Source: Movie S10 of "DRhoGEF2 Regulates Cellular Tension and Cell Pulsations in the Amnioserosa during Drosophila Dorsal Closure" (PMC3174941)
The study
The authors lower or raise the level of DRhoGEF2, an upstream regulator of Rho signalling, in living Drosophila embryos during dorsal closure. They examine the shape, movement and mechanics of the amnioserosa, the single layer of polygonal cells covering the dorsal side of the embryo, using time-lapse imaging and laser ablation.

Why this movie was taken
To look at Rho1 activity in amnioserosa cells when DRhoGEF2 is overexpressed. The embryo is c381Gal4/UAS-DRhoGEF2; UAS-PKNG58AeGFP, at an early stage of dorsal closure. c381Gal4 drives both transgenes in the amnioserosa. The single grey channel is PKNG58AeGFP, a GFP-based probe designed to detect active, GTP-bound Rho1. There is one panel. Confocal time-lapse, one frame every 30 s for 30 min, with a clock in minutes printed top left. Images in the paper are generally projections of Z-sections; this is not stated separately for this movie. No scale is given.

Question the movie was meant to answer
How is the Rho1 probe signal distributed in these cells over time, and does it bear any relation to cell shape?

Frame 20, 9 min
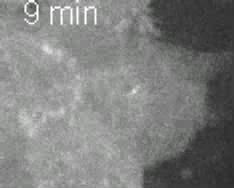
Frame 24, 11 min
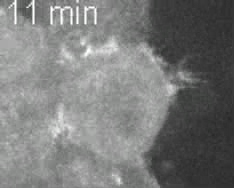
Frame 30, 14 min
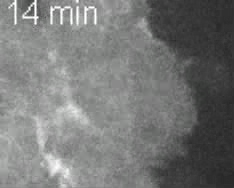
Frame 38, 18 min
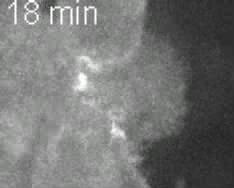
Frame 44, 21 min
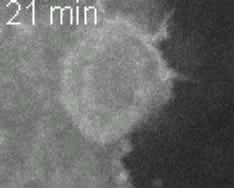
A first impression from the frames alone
Rho1 foci gather while the visible outline spreads, about every five minutes, suggesting apical contraction squeezes cytoplasm outward. Seen: foci appear near 7, 12.5, 17.5 and 22.5 min when the cell is compact, then coalesce or fade as the free edge advances and the cell dims; retraction comes after they have gone. The area occupied by foci shrinks at 7-8.5 and 22.5-24 min while the outline grows. Known: Rho1-GTP promotes myosin contraction, and cytoplasm is nearly incompressible. Inference: the probe outline may show the cell body below the junctions, so apex and body could change in opposite directions. The alternative, spreading or stretch triggering Rho1, is not excluded. The 2-4 min and 27 min pulses fit less cleanly.

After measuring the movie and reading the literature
Rho bursts coincide with cell spreading, not shrinking
In one fly-embryo cell with too much Rho activator, four of six bursts of bright Rho spots came just as the cell's visible outline spread, whereas in a sister movie cell tops shrink around myosin pulses, so top and body might change oppositely, but no image shows both in one cell.

The tests that would settle this claim cannot be run on the supplied movies: none shows junctions and cell body together in one cell, in depth, with an inert cytoplasmic marker. The opposite motion of apex and body is therefore inference. The timing of Rho bursts against the visible outline, in one cell, is what is seen.

Rho normally switches on myosin, so a Rho burst should make the top of an epithelial cell smaller. Here the outline does the reverse. The edge cell is compact, bright and round; foci appear; its margin moves into the dark area and the cell dims; the foci fade; the margin returns. Foci peaked at frames 7, 16, 27, 38, 47 and 55, about 4.8 min apart, and the edge advanced 17-34 px with four of those six. The other two fail: frame 7 follows a large leftward shift, and the strong burst at frame 55 has no advance. Foci correlate with edge velocity (r=0.57 with velocity 30 s ahead, 0.50 at zero lag; surrogate p=0.008), also after subtracting neighbours' edges. Two advances hold relative to debris, but one retraction is largely drift.

In Movie S9, same overexpression but cadherin-marked, apical area was negatively related to mean myosin in 22 of 22 cells at zero lag, and most strongly 50 s later (21 of 22; median r=-0.84). Fig. 5C agrees. If Rho foci and myosin mark one contraction, the Rho-movie outline is not the junctional apex, and may be a body that spreads and thins as the apex contracts. Its brightness falls as it spreads (r=-0.72) and its margin blurs.

Against this, edge motion starts 0-60 s before the foci peak, so stretch-triggered Rho is open. Summed myosin opposes area weakly at zero lag (14 of 22), and focus contrast, the nearest analogue of the Rho foci, is not negative at 50 s (8 of 22). A bleb-like apex retracted by Rho (compare PMC3997421), or local z-movement, could look the same.

The paper reports the Rho pulses and a matching period; Fig. 7B shows the stages but no sign or phase. In follicle cells Rho and basal pulses accompany basal expansion (PMC11001887). What remains new is the sign and timing of the outline in one cell; a paper on basolateral coupling recalled from memory could not be found or checked.

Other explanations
1) Apical bulge (bleb-like) cycle, about 20%: the compact dome is a swollen apex; Rho foci rebuild and retract it, and the outline seen switches from dome to skirt. For: a smooth, nearly foci-free dome precedes bursts (fr14, 25, 45, 54); PMC3997421 describes medial foci probably associated with bleb contraction in amnioserosa expressing activated myosin kinase. Against: domes are cell-wide. Untested without z.
2) Spreading or stretch triggers Rho, about 17%. For: velocity leads foci by 0-30 s in the cell, 30-60 s after neighbour subtraction, 60 s at the bottom neighbour; left-region foci are opposed to this cell's foci, r=-0.35 at lag 0. Against: left-region foci are only weakly related to this cell's edge (0.33 at most); frames are 30 s apart, so a lead of one frame is barely resolved.
3) Local movement in z, or optics, about 13%. For: dimming and blur accompany spreading; defocus is plain after fr55. Against: in fr37-39 a neighbour's rim is crisp while this cell's margin is fuzzy, so whole-field defocus fails; local z-movement is not excluded.
4) Drift or chance, about 5%. For: few cycles, strong drift, earlier p=0.06 and 0.17. Against: p=0.008 and 0.04, survival after neighbour subtraction, two advances relative to debris.

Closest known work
Nearest: PMC3174941 (source; opened). Same Rho pulses, and apical area opposed to myosin. What is left as new is only the sign and timing of the probe outline around each burst, in one cell.
PMC11001887 (opened, passages): in fly follicle cells Rho1 and basal actomyosin pulses accompany basal area expansion. Same sign of Rho and area; differs in being basal, Rac-linked, another tissue, and not shown as displacement by apical contraction.
PMC3997421 (opened, passages): foci and blebs in amnioserosa with activated myosin kinase; no body-outline phase in the passages.
PMC4656187 (opened, passages): amnioserosa mechanics, citing cell volume loss late in closure; no body outline in the passages.
PMC11586522 (abstract only): volume conservation converting apical constriction to elongation in ventral furrow models; not cyclic.
PMC13244296 (abstract only): apical and basal coordination in MDCK.
From memory, sought in a check and not found, so unchecked: work by Jayasinghe and Hutson on basolateral coupling of amnioserosa oscillations. It could remove the novelty.

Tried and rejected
Drift as sole cause: rejected by neighbour-edge subtraction and debris-relative advances. Whole-field defocus: rejected by simultaneous crisp and fuzzy margins, although late frames are defocused. Debris spot as a full reference: it moves and is unreliable after about fr30. First shift tests weak: p=0.06 and 0.17. S9 focus contrast did not support opposition at 50 s. S7 comparison returned no result. No repeated frames; frame 1 has a different display. Automated edge values for fr1-4 are unreliable and were not used.

